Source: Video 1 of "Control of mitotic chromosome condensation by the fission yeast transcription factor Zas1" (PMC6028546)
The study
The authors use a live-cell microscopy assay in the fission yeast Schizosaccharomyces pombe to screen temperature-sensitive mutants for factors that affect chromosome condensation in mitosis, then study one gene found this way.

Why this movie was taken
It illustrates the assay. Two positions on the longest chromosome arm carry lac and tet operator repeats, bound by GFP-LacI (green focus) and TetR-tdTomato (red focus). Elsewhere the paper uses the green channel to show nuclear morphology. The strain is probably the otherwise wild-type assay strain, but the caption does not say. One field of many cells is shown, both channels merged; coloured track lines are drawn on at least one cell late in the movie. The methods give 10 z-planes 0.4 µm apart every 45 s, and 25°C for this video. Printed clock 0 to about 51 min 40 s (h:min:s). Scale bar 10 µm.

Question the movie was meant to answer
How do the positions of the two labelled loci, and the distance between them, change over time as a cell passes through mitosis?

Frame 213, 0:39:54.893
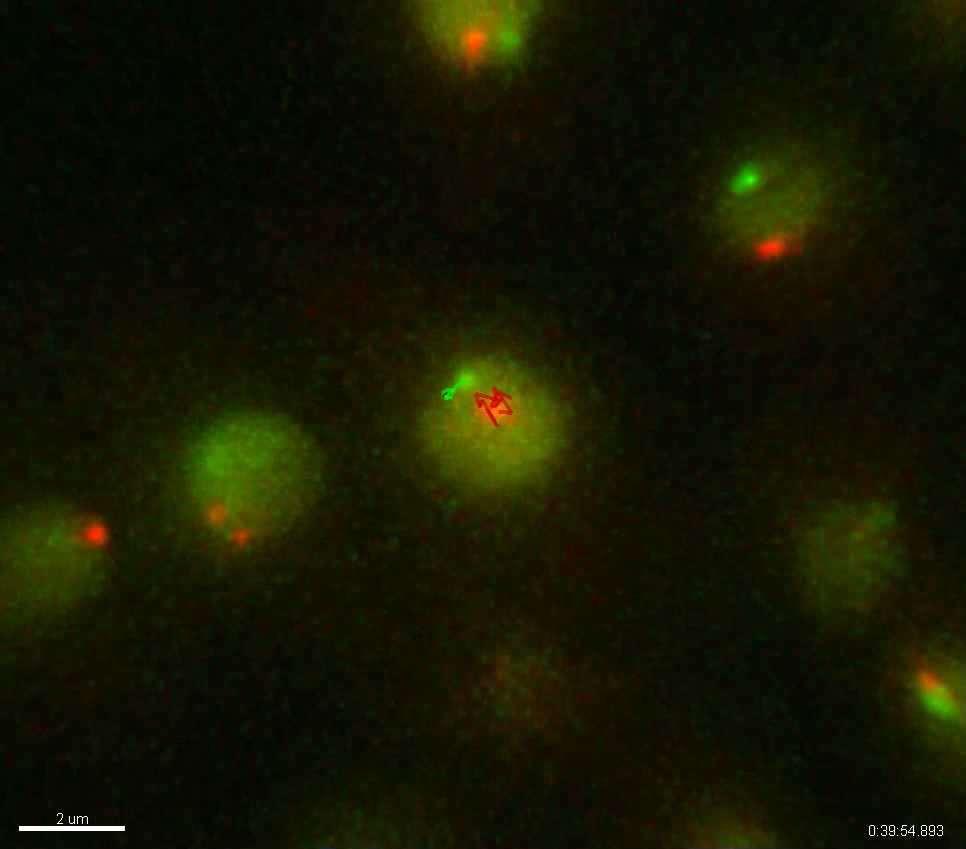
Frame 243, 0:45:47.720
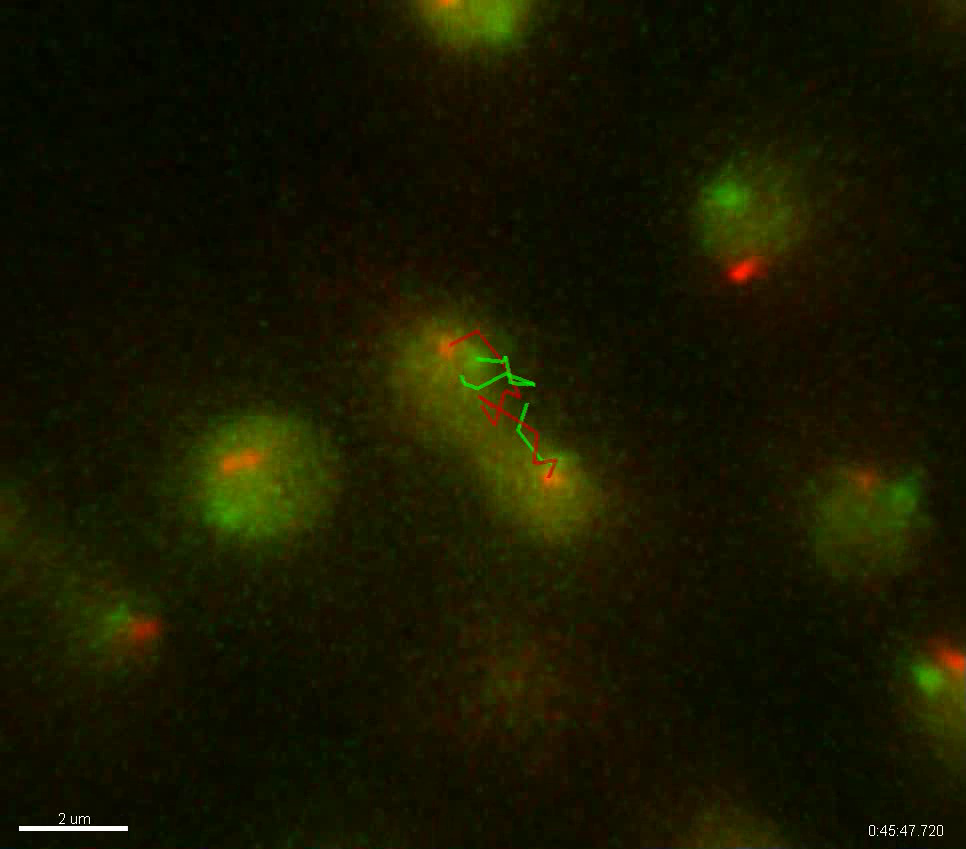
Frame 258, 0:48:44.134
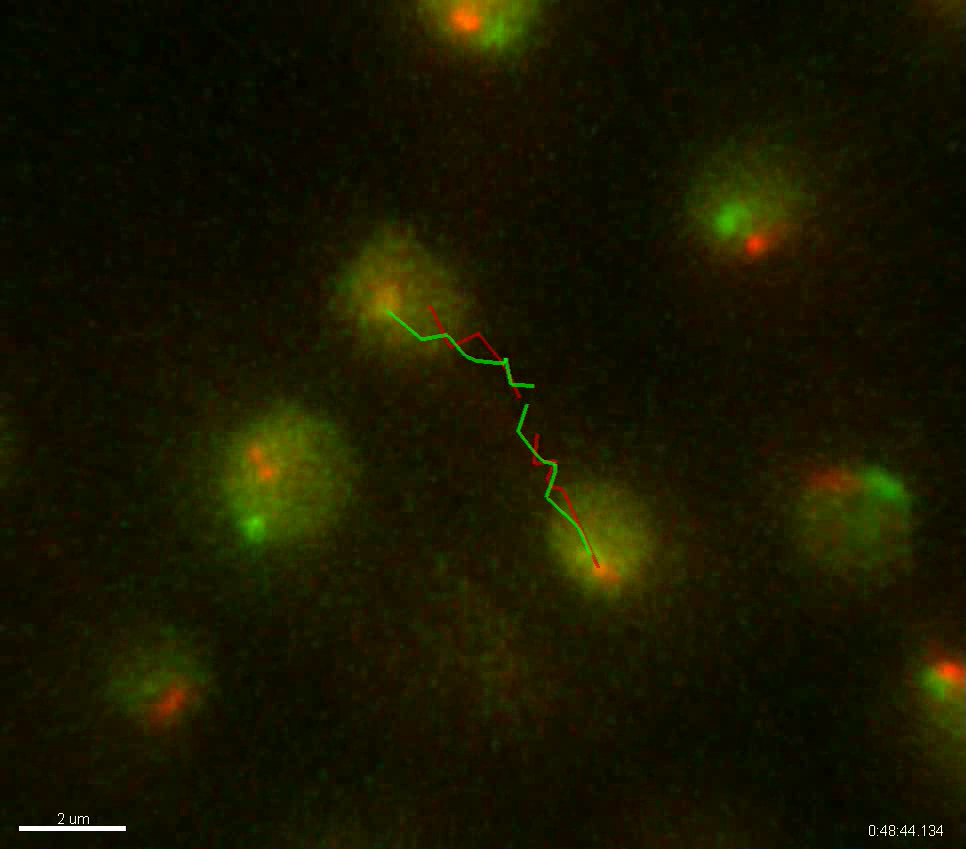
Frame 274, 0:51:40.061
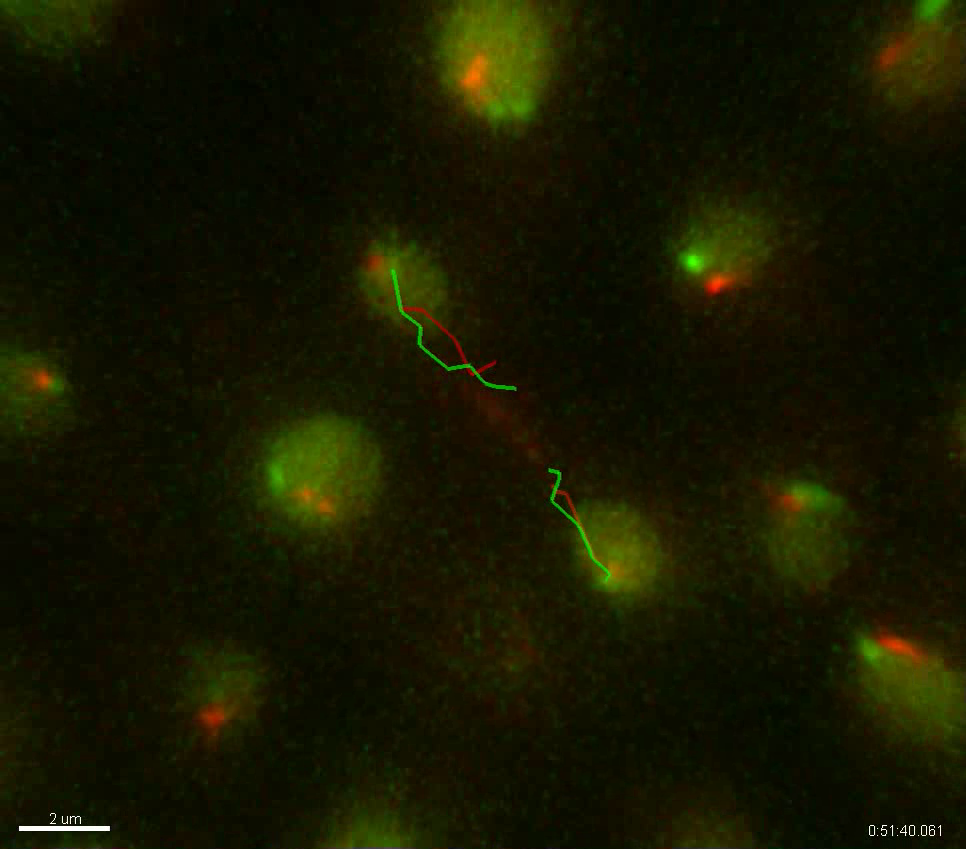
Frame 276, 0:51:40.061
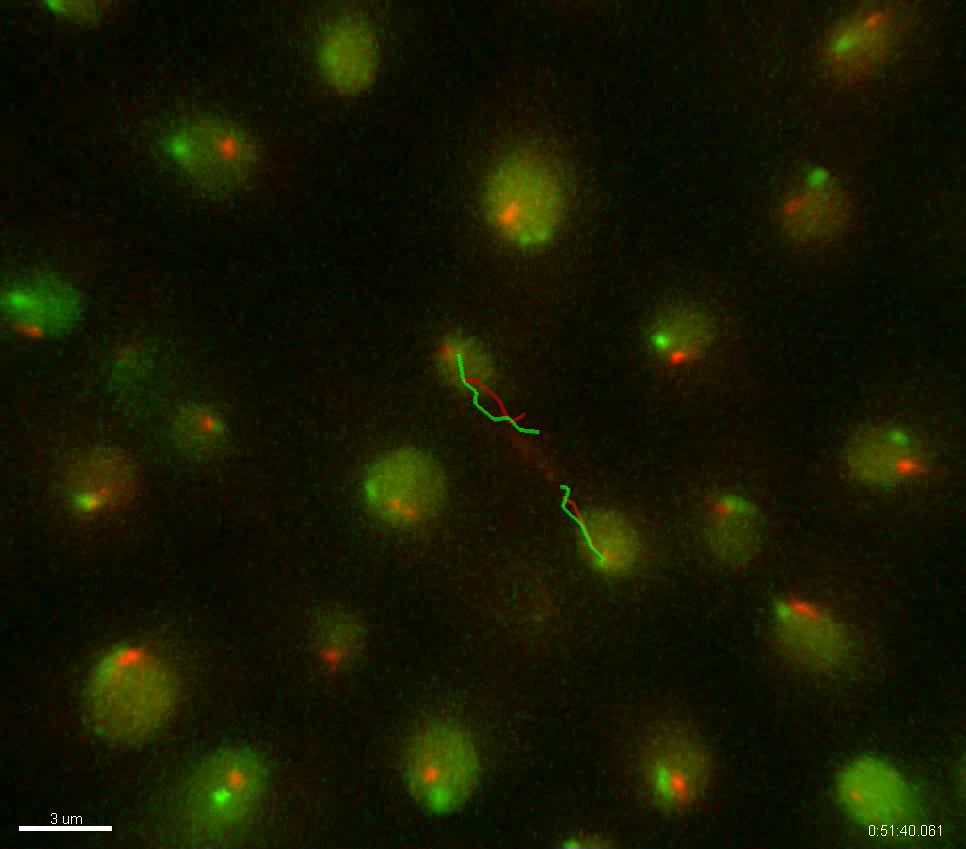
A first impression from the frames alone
Arm spacing changes in three steps: shortest just before sisters part, longer in early anaphase, short again in the daughters. Frames: projected lac-tet spacing is about 0.35 um at 42:04. It is 0.4-0.7 um within each sister set in early anaphase, with lac trailing tet, and 0.3-0.4 um by about 48 min. The second cell's visible daughter also widens, from about 0.2 to 0.55 um by 46.6 min, but its return is not seen. Established knowledge: in budding yeast, trailing arms stretch and then recoil with condensin's help. Inference: anaphase compaction may include elastic recoil or a second shortening step, so averaging over all of anaphase would mix two states. Rotation of the arm in depth is the main alternative, and the minimum is a single time point.

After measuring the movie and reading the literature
Yeast arm spacing rises and falls in anaphase
One tracked yeast cell shows its two chromosome-arm marks close, then wider, then close again as sisters part, but nine other cells in the movie do not clearly repeat this, and the paper's own graphs already show the late shortening.

As sisters part, each chromosome arm is pulled from its centromere, so marks along it may be drawn apart before the arm shortens. The reader saw three steps in the tracked cell: close, wider, close.

The counts against come first. Nine other mitoses in the same movie do not clearly repeat it. Spacing rose after parting in 3 of 8 testable cells and was lower by over 0.1 um in 4 of 8. It was lower late than early in 6 of 7, but by over 0.1 um in only 2, p=0.11; without one noisy cell p=0.22. Video 2 has no foci.

The sequence is nevertheless present in the tracked cell: 0.44 um just before splitting, 0.44-0.67 um in the next two images, 0.15-0.35 um by frames 256-260. The minimum is a single image, the daughters peak at different times, and error is 0.1-0.2 um. The second enlarged cell's visible daughter widens from 0.22 to 0.57 um, as the reader said; no return is seen. Rotation in depth is a good account of the sharp minimum.

What is firm is orientation: tet sisters are farther apart than lac sisters in 9 of 9 wide-view cells, 42 of 42 frames, with channel offset at most about one pixel. This fits arms drawn along the spindle, but Fig. 1A draws lac beside the centromere. The caption names neither strain nor loci, so another array arrangement is likely (inference).

The paper already plots the time course in 3D at 34C (the movie is at 25C). Fig. 1B is about 0.8 um at onset, about 0.9 at +130 s and 0.67 after +300 s. Figs 1F, 6D, 7D and S2D show a shoulder or small bump and a later fall. On average the shortest state is therefore late anaphase, not just before parting. Arm stretching is named for zas1-delta-aj3 cells, and restoring Cnd1 abolishes it. The point that averaging all anaphase mixes states is right, and visible in those plots.

Budding yeast gives the same order, stretch then shortest in late anaphase, and condensin-dependent recoil. Petrova 2013 could not be opened.

Seen: the sequence in one cell, widening in part of a second, spindle-aligned arms in nine. Trend only: late shortening in this movie. Untested: a wild-type rise, recoil, condensin's part. Largely ordinary. Best test: 3D distances every 10 s with a pole marker and mapped arrays, in wild type and condensin mutants.

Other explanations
(1) Projection: the arm swings in depth, giving a one-image minimum. For: daughters out of step, only 3 of 8 other cells rise. Against as the whole story: 3D averages still show a shoulder and a second fall. About 0.6 for the tracked cell's sharp minimum. (2) Localisation error from weak green foci, haze and drawn tracks, 0.1-0.2 um, as large as most changes; cannot give 9 of 9 tet-ahead cells. (3) Unfolding in an elongating nucleus without stretching: not excluded; raised by Kruitwagen for budding yeast. (4) Active late condensation rather than recoil: not excluded. (5) Channel offset: excluded as main cause.

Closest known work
Nearest: PMC6028546 (source, opened), same assay, many cells in 3D, plots the second shortening. PMC4755758 Kruitwagen 2015 (opened in passages): budding yeast spacing stretches at anaphase onset and is shortest in late anaphase; the same order in another species. PMC2938479 Renshaw 2010 (opened in passages): stretching then condensin-dependent recoiling, with mechanism tests. PMC7897502 (opened in passages): fission yeast spacing in interphase and mitosis. PMC3623070 Petrova 2013, the original assay, could not be opened. Left as new: nothing established; possibly a fission-yeast wild-type rise, which this movie does not demonstrate.

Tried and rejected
Pooled means with SEM over sister pairs made the late fall look firm; the per-cell paired test and dropping cell G did not, so that claim is narrowed. Cells F, J, L were left out (weak or no usable foci pairs), later mitoses after about frame 90 were not measured, D and G give 2 frames each for orientation. Counting held movie frames as time points was rejected. Frame 213 is not onset; red splits at f229. Pre-onset values are 1-2 per cell and use the brightest focus. Second-cell values after f249 are cut by the picture edge or mis-picked. Phase correlation failed on an option; direct cross-correlation replaced it.

